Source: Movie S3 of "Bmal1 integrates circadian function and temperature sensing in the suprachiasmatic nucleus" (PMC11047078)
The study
The authors keep slices of the mouse suprachiasmatic nucleus (SCN), the master circadian clock of mammals, alive in culture, image them for days, and ask how circadian timing and temperature act together on clock-controlled signals. Some slices have reduced levels of the clock gene Bmal1.

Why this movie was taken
It shows a wild-type slice, the comparison for a slice with reduced neuronal Bmal1. Slices from mouse pups received viral vectors carrying two reporters: Syn-jRCaMP1a, a fluorescent sensor of calcium inside neurons, and Rbm3-Luc, a luciferase reporter (bioluminescence) of activity of the promoter of Rbm3, a cold-response gene. Two panels show the same slice: left (red) should be neuronal calcium and right (magenta) Rbm3-Luc; this order is stated for Movie S1 and assumed here. The chamber goes from 37 °C to 32 °C and back to 37 °C, over several days; the temperature is printed at top left. The frame interval is not stated for this movie. Scale bar 100 µm.

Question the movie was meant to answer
How do the two signals behave over time and across the slice at each temperature?

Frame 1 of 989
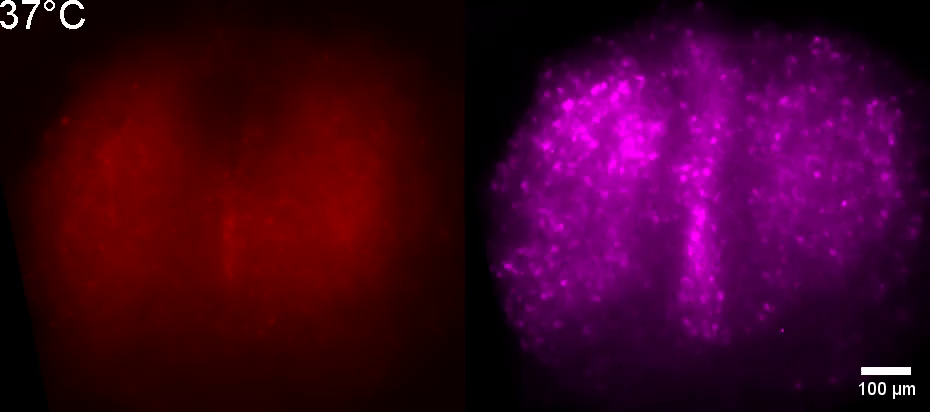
The slice holds the paired suprachiasmatic nuclei, one either side of the midline where the third ventricle normally runs. In each SCN neuron, CLOCK and BMAL1 drive Per and Cry, whose proteins feed back to repress them about once a day. From other work, this loop shapes daily firing and calcium, and synaptic and peptide signals such as VIP hold the neurons in an ordered sequence of phases. jRCaMP1a, under the synapsin promoter, reports calcium in neurons; Rbm3-Luc reports Rbm3 promoter activity and need not be confined to them. Rbm3 encodes a cold-induced RNA-binding protein, so stepping from 37 to 32 °C and back asks whether clock and temperature both drive its promoter, and whether the calcium rhythm persists.

At 37 °C, neuronal calcium is modest and diffuse across both nuclei, with few cells resolved, perhaps a low circadian phase, though one frame cannot give phase. The Rbm3 promoter is already active in the warm: many separate cells glow, most strongly in the upper part of one nucleus and in a strip along the midline, possibly cells lining the ventricle. The imbalance between nuclei could reflect uneven viral transduction or tissue depth as much as biology.

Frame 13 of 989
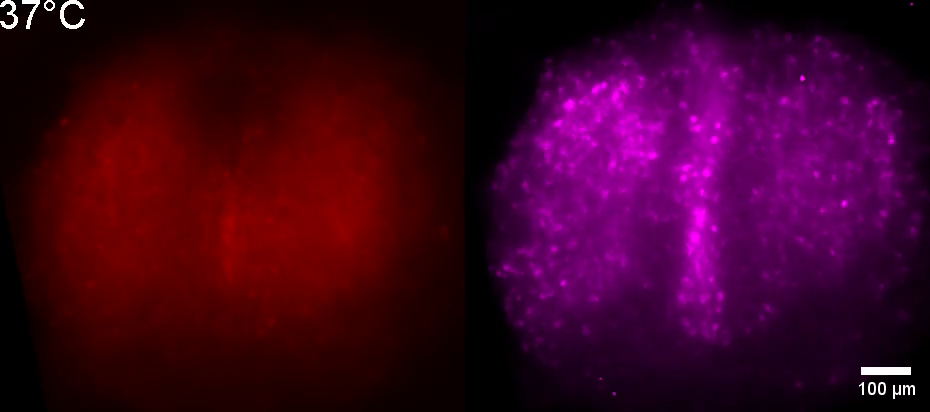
At constant 37 °C, cells of the SCN are turning down the Rbm3 promoter, so something other than temperature is driving it; the clock is the likely candidate. Rbm3-Luc falls gradually in the dorsal cluster of the brighter nucleus and, less obviously, across the opposite one, with the same cells staying in place and dimming together. Luciferase light falls only as existing enzyme is lost faster than it is made, so transcription probably slowed before the glow did.

The midline cells keep nearly all of their signal. General luciferin loss should have dimmed them too, unless their display is saturated, so this hints that they follow the rhythm weakly or at another phase.

Neuronal calcium meanwhile creeps upward in both nuclei, only slightly but steadily. This fits my tentative reading of an early low phase and suggests calcium rises as Rbm3 activity falls, though a full cycle is needed to show either rhythm.

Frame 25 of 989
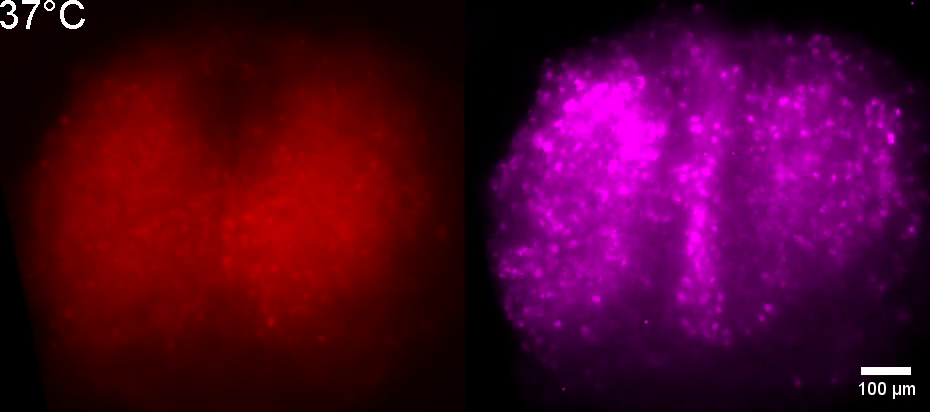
SCN cells at a steady 37 °C are now switching the Rbm3 promoter back on. Rbm3-Luc bottoms out soon after the previous frame, then climbs slowly and finally steeply. This recovery argues against luciferin loss as the cause of the earlier fall and strengthens the case for clock control, though one full cycle is still to come.

The dorsomedial cells of the brighter nucleus climb first and furthest, until their glow merges at the display limit; the rest of that nucleus and the opposite one follow more modestly. From other work, dorsomedial neurons often lead daily waves of clock-gene expression, but stronger transduction could exaggerate this lead. The midline cells show no comparable surge, so they are probably under weaker circadian control.

Neuronal calcium keeps rising in both nuclei, and more individual neurons stand out. Its rise began before the Rbm3-Luc trough and now accompanies the rebound, so my suggestion of opposing rhythms was wrong: calcium more likely leads, partly because luciferase takes time to accumulate.

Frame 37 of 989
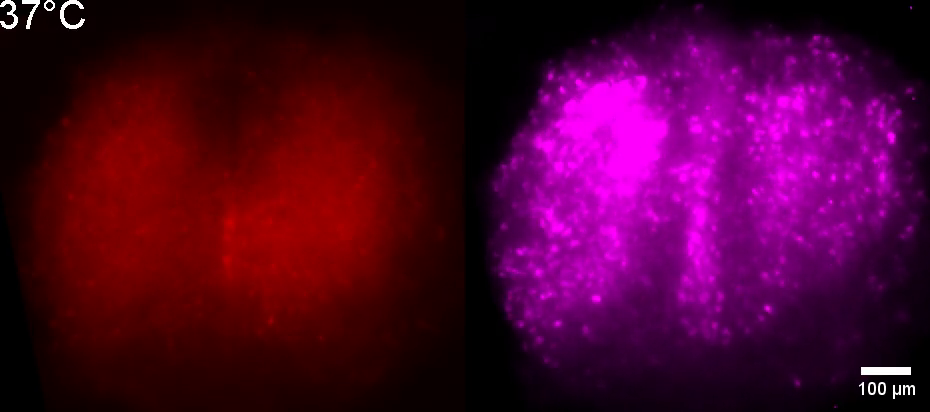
SCN neurons have passed their daily calcium peak while the Rbm3 promoter reporter is still near its own maximum. Neuronal calcium crests early in this interval, then fades across both nuclei. Rbm3-Luc keeps climbing after that, levels off, and only begins to slip at the end. This supports calcium leading Rbm3-Luc. Calcium-dependent transcription could link the two, but the clock may drive each separately, and slow luciferase turnover would delay the reporter either way.

The dorsomedial cells of the brighter nucleus now exceed the display range, so their true peak is hidden. Dorsomedial cells in the opposite nucleus also brighten clearly, which makes a real regional difference more likely than uneven transduction alone.

A short row of neurons beside the midline keeps its calcium high as the surrounding nucleus dims, so these cells probably peak later. The Rbm3-Luc midline strip again changes little, consistent with weak circadian control there.

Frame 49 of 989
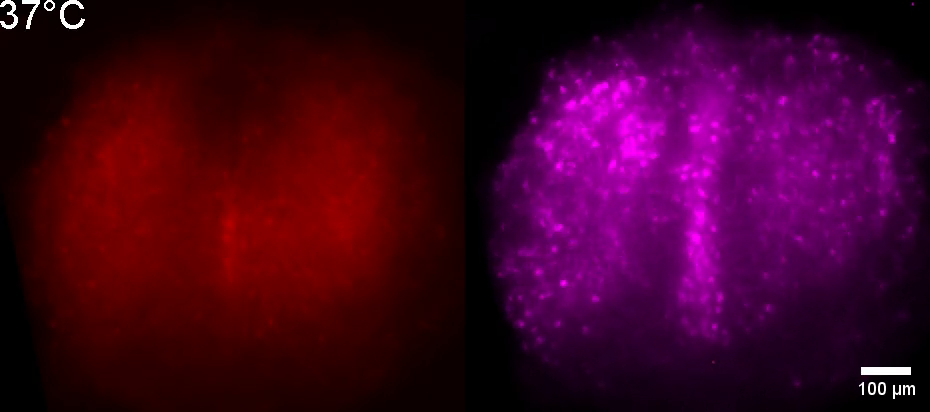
SCN cells are now in the falling half of a second Rbm3 cycle, still at 37 °C, so this drop repeats the first without any temperature cue. Rbm3-Luc declines steadily in both nuclei, by about a quarter. The saturated dorsomedial mass of the brighter nucleus breaks back into single cells, and its counterpart across the midline loses most of its excess over neighbouring cells, so dorsomedial cells show the largest absolute drop. Repression by the clock has probably slowed transcription, with light fading as luciferase turns over.

The midline strip dims too, by 11–14%, about half as much in proportion as the nuclei. Its cells therefore seem to follow the clock weakly rather than ignore it, although light scattered from the nuclei could contribute.

Neuronal calcium falls first and lies at a flat low by the end, while Rbm3-Luc is still falling; no part of either nucleus has clearly begun to rise. Calcium led the first Rbm3-Luc trough too. The midline neurons dim less than their surroundings through the calcium low, so they may be weakly rhythmic rather than simply late-peaking as I suggested.

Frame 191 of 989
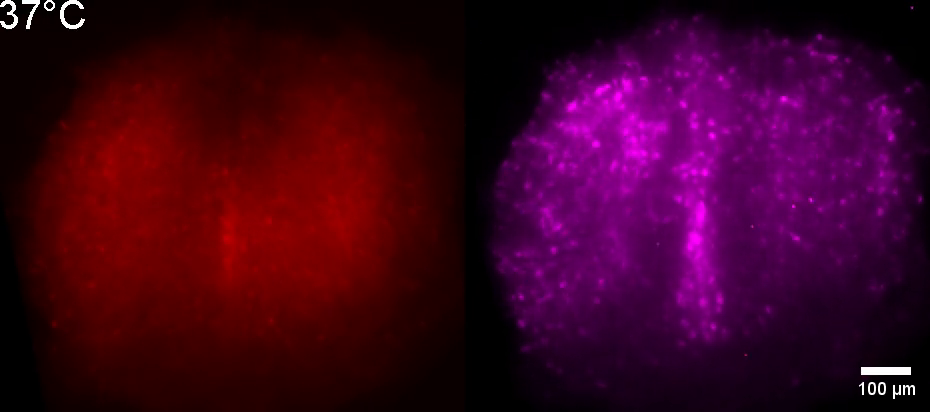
The SCN clock keeps both outputs cycling at 37 °C, and the tissue returns to almost the same state after about three more cycles. Each lasts roughly 47 frames; if that is about a day, frames are around half an hour apart. The latest cycle repeats the sequence: neuronal calcium leaves its low near frame 143, about ten frames before the Rbm3-Luc trough, crests near 169, about six frames before Rbm3-Luc peaks, and is back at its low by 191 while Rbm3-Luc is still falling. This stable order supports a fixed phase relationship but does not show that calcium drives the promoter.

Rbm3-Luc rises somewhat faster than it falls, as expected if a burst of transcription ends and luciferase then decays. Dorsomedial cells again show the largest absolute swing, on both sides. At matching phase, Rbm3-Luc is modestly dimmer, perhaps through luciferin loss or lower expression, but its rhythm has not collapsed. The midline Rbm3-Luc strip brightens slightly in each cycle, through weak rhythmicity or light scattered from its neighbours.

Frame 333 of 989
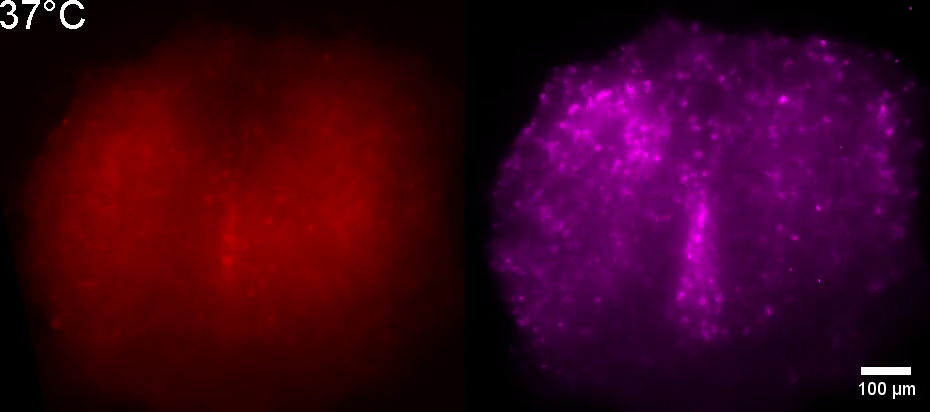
The SCN clock runs about three more cycles at 37 °C and returns to nearly the same phase, still near 47 frames per cycle, giving a stable warm baseline for the cooling step. In the latest cycle, neuronal calcium climbs while Rbm3-Luc is at its trough and crests about six frames before it, roughly 3 h at the half-hour spacing inferred earlier. Dorsomedial cells surge to the display limit and fade as calcium approaches its low, so the ordered coupling persists. The saturated area is smaller at each of these three peaks, however, and in the opposite, unsaturated nucleus the peaks fall by about a tenth. Reporter output is slowly declining, through luciferin loss, lower promoter activity or focus, while calcium crests hold steady, which argues against failing neurons.

The midline cells change as well: the scattered cells above the main strip lose Rbm3-Luc, fading even as the nuclei peak, by about a third overall. General substrate loss would not spare the neighbours to this extent; these cells are probably reducing promoter activity, deteriorating, or shifting out of focus as the slice remodels.

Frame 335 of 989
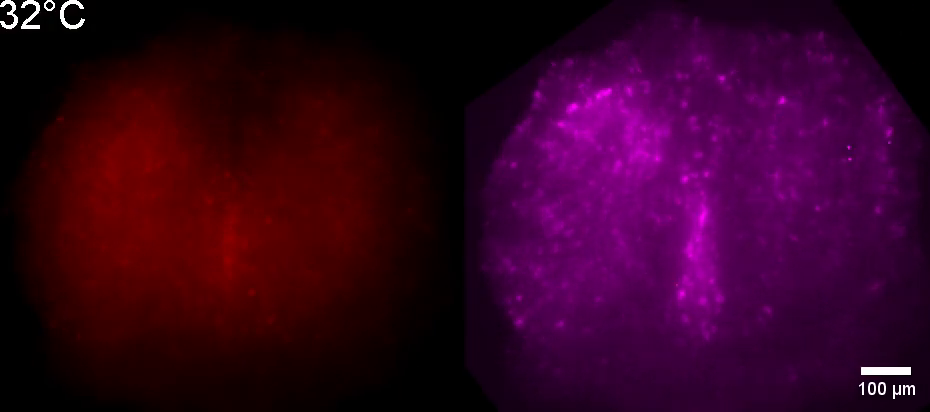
SCN cells have just entered the 32 °C phase, and the slice shows no obvious burst of Rbm3 promoter activity. The dorsomedial cluster and midline strip keep their Rbm3-Luc pattern. The general haze is stronger, but it extends beyond the tissue, so it is background rather than cold-induced transcription. A cold response would probably take hours to appear, as new luciferase must be made, and cooling also alters luciferase chemistry directly.

Neuronal calcium looks lower in both nuclei, when the warm rhythm would predict a slow rise. Cooling could reduce firing and calcium entry, or shift the sensor's brightness. However, the drop is sharper in one nucleus while the midline neurons still stand out, and the framing and sharpness have changed too, suggesting altered illumination or focus, or a pause in recording. Neither the clock's phase nor its response to cold can be judged from this step; the next cycles at 32 °C must show whether rhythms persist and Rbm3-Luc climbs.

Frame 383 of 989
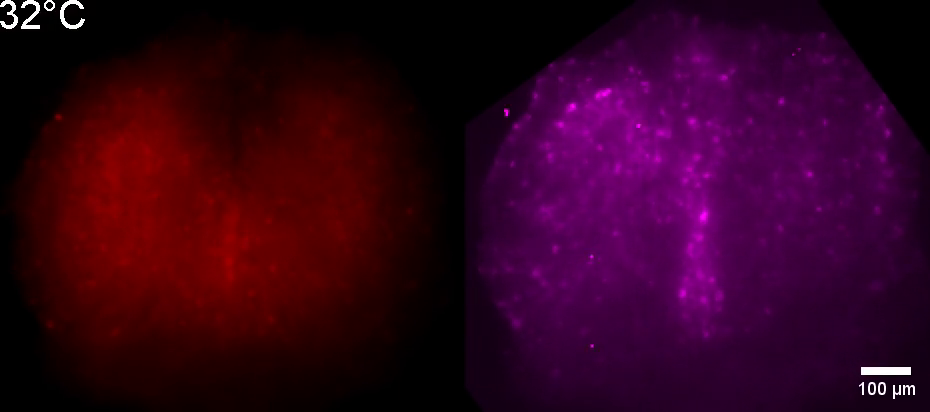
The SCN clock keeps running at 32 °C: both outputs complete about one cycle in these 48 frames, close to the warm period. This fits the temperature compensation known for mammalian clocks, though one cycle gives only a rough period. Neuronal calcium recovers from its post-step low, crests near frame 353, reaches a low near 374 and is rising again by the end. Rbm3-Luc crests almost together with calcium this time, then falls to a trough near 380, about six frames after the calcium trough. The usual delay is therefore lost at the first cold peak and kept at the trough. A fading light output after cooling, as luciferase chemistry slows, could pull the apparent peak early without any change in promoter timing.

Dorsomedial cells again show the largest swing. No cold-induced rise appears yet: both nuclei and the lower midline strip end 10–15% dimmer than just after the step, while the upper midline cells end marginally brighter.

The midline neurons' calcium rises and falls with the surrounding nucleus but less strongly, so the row merges into it at the crest and stands out again as the nucleus dims. These neurons look weakly rhythmic rather than differently timed.

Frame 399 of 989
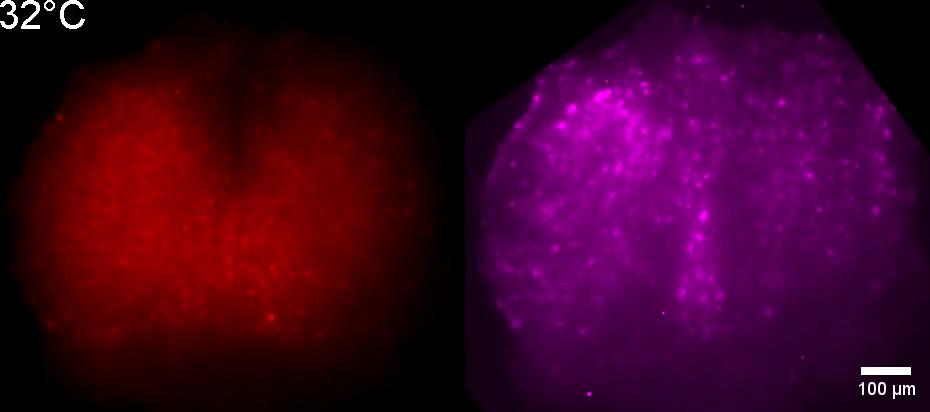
SCN cells at 32 °C are starting another cycle in the same order as in the warm. Neuronal calcium climbs steadily across both nuclei and slows near the end, close to its crest and about 47 frames after the previous one. This second cold cycle strengthens the case for temperature compensation. Rbm3-Luc stays near its trough at first, then rises across both nuclei, by about a third in the dorsomedial cells of the brighter nucleus and a quarter opposite, with no clear regional leader. Calcium therefore still leads, but luciferase accumulation probably contributes to the lag. The midline Rbm3-Luc strip gains only about a tenth, so this looks mainly like clock-driven promoter activity in the nuclei rather than a tissue-wide cold response.

Several ventral neurons near the midline emerge as calcium rises, and one at the ventral edge brightens especially late, suggesting cell-to-cell phase differences.

The midline calcium row brightens modestly but is overtaken by its surroundings, which again fits weak rhythmicity better than a different phase.

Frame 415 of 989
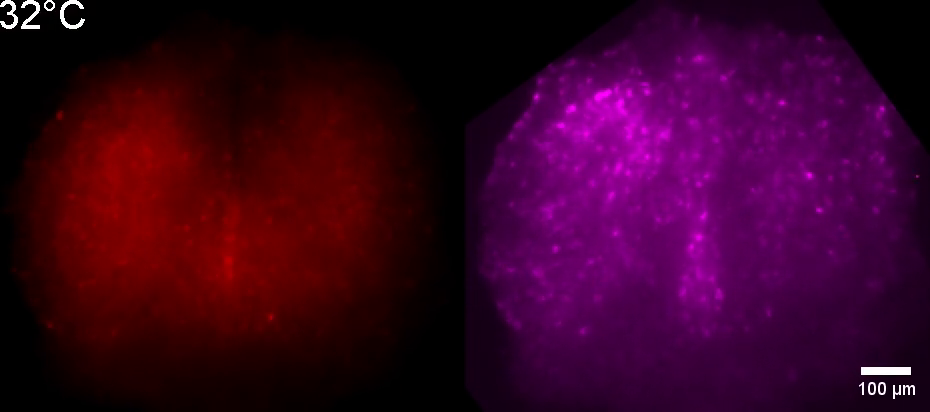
SCN neurons at 32 °C pass their calcium crest and enter the falling phase before the Rbm3 promoter reporter does, so the warm order is restored in this second cold cycle. Neuronal calcium holds for only the first few frames, then declines. The ventral neurons that had just emerged near the midline fade back fastest, while the lateral parts and the core of the brighter nucleus lose less. Rbm3-Luc rises a little further, peaks near frames 406–407, about six frames after calcium, and is back to roughly its starting level by 415, without the broad saturation of warm peaks. Cold therefore still produces no obvious gain in the nuclear reporter light, but slowed luciferase chemistry could mask one.

The midline calcium row dims as well, by less than half as much as the tissue beside it, which is why it stands out again. This fits a weak rhythm in step with the nuclei, not a later peak. The upper midline Rbm3-Luc cells end slightly brighter although the nuclei have turned down, while the lower strip slips, so the two parts may be under different control.

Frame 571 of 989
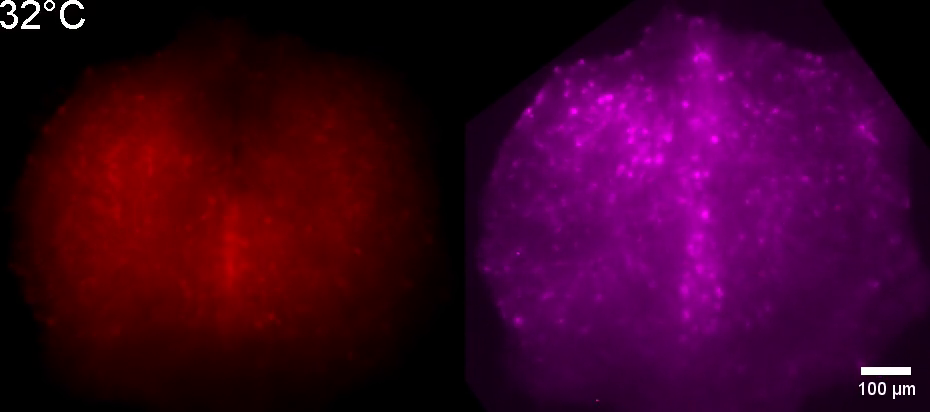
The SCN clock keeps time through about three more cycles at 32 °C, with calcium crests near frames 448, 497 and 546, about 48.5 frames apart. That is only about 3% longer than in the warm, strong evidence for temperature compensation. In the latest cycle, calcium crests near 546 and is falling by 553, when Rbm3-Luc peaks, so cold has not uncoupled the two outputs. Ventral neurons near the midline have the deepest calcium swing and crest with, or a frame or so before, the lateral nuclei.

Dorsomedial peaks stay milder than in the warm, with only scattered cells at the display limit. Beneath the rhythm, Rbm3-Luc creeps upward. Each nuclear trough is brighter than the last, mostly as diffuse light, and the upper midline cells climb almost continuously, about 40% brighter than at frame 415. The lower strip first fades, then recovers late in the interval. A slow cold response would fit, strongest in the upper midline, but remodelling, focus or accumulating luciferase could contribute. Recovery above the strip makes my suggestion that those cells were deteriorating less likely.

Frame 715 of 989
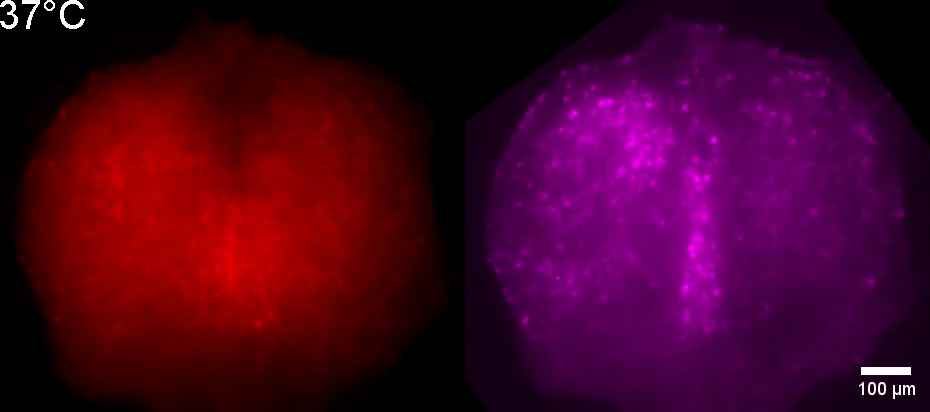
SCN cells go on cycling through the last cold days and return to 37 °C near frame 668 without losing clock phase. Calcium crests near 689, about three cycles after the crest near 546, so warming caused no obvious reset. Dorsomedial Rbm3-Luc follows, reaching the display limit in part near 695 and then fading.

Rbm3-Luc jumps by 5–10% everywhere within a few frames of warming and subsides, as expected from faster luciferase chemistry; light shifts instantly at temperature steps in other cells (PMC5117186).

The midline cells respond more slowly. Having brightened through the cold into an almost continuous strip, they lose about a fifth of their upper signal within 12–15 frames, even as the dorsomedial cells surge, and nearly half by 715. The lower strip loses less. Both nuclei also end dimmer than in late cold. Reversal on warming favours slow cold induction over remodelling, though one step is not proof.

Neuronal calcium at matching phase is higher than at 571. Its crests and troughs were already climbing before warming, so warmth alone cannot explain this; sensor accumulation or focus may contribute.

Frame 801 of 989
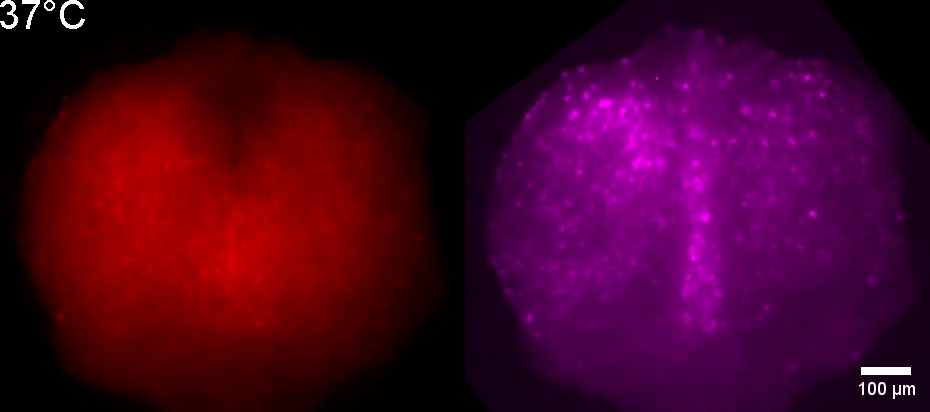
SCN cells complete almost two more cycles after rewarming and keep time. Neuronal calcium crests near frames 735 and 782, the second about 93 frames after the first warm crest, so the period is back to about 46–47 frames and shows no lasting effect of the cold.

In the latest cycle, calcium leaves its low near 757, climbs steeply from about 765, then loses most of its gain by 795. The brightest region is ventral, beside the midline, where signals merge at the display limit. Rbm3-Luc is at its trough near 767, surges dorsomedially to a peak near 789, and is falling by 801. Calcium leads by about seven frames at the peak and ten at the trough, but luciferase accumulation probably adds some of this delay.

The upper midline Rbm3-Luc cells stop fading near 723 and regain about a third of their brightness by 790, still well below their late-cold level, while the lower strip rises and falls weakly with the nuclei. Output there can therefore grow without cooling.

The midline calcium row follows the nuclei with a smaller swing, so it is hidden at the crest and re-emerges afterwards.

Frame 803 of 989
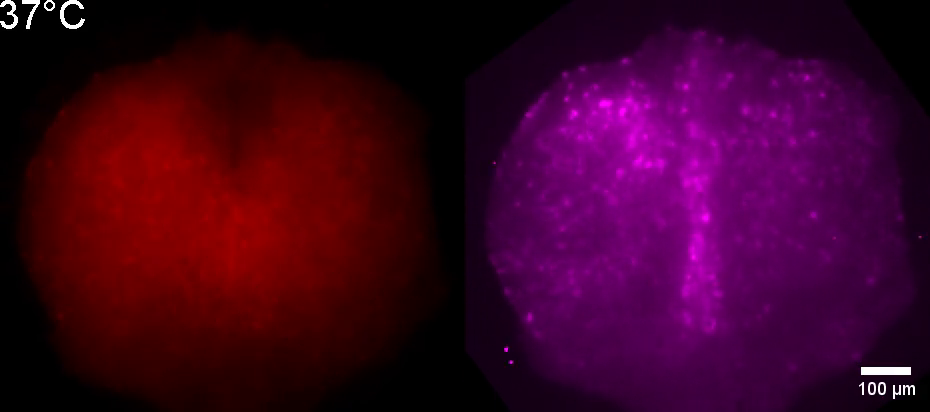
SCN neurons are probably still in the late falling phase of their calcium cycle, with the clock's repressive arm lowering firing and calcium entry, but this short step cannot show how much of the change is physiological. Neuronal calcium dims by about a fifth across both nuclei, and individual neurons and the midline row lose contrast together. So sudden and uniform a loss, alongside altered framing, suggests changed focus or illumination or a pause in recording, on top of any circadian decline.

Rbm3-Luc keeps its pattern: the dorsomedial cells remain bright after their peak, and the midline strip persists. The promoter's output therefore shows no abrupt response, as expected when luciferase turns over slowly.

The temperature label stays at 37 °C, so calcium signal can drop abruptly without cooling. The drop at the earlier cooling step therefore need not have been thermal.

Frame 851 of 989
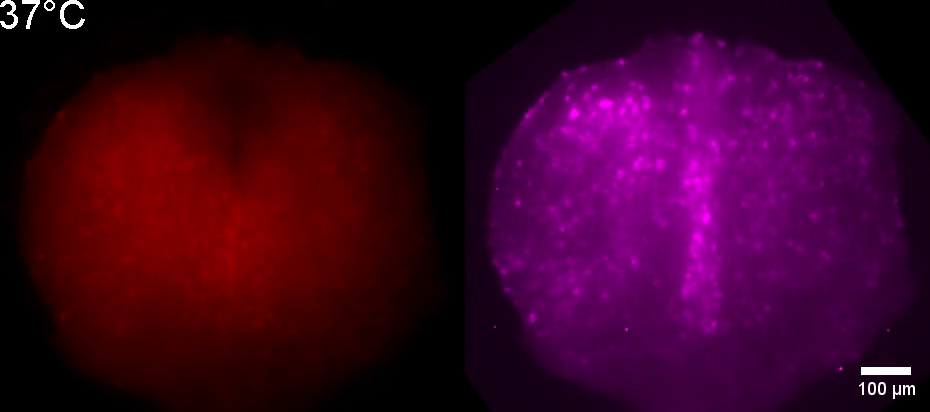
SCN cells complete another full clock cycle at 37 °C. Neuronal calcium bottoms out near frame 807, climbs from about 811, crests near 825, strongest beside the ventral midline, then drops to a low near 845 and edges up by 851. Dorsomedial Rbm3-Luc starts from a low near 805–809, surges to the display limit, peaks near 831 and stays high at 835 when calcium is already falling, and has broken back into single cells by 851. The order thus persists, with the plateau probably reflecting luciferase turnover after transcription slows.

Both peaks arrive early: calcium about 43 frames and Rbm3-Luc about 42 frames after the last, instead of about 47. Because the two outputs shift together, a pause in recording of about 2 h around frame 802 would explain this more simply than a clock shift.

The midline strip brightens and stays brighter at 851 than at 803 without cooling, especially in its upper part, so its output also drifts independently of temperature.

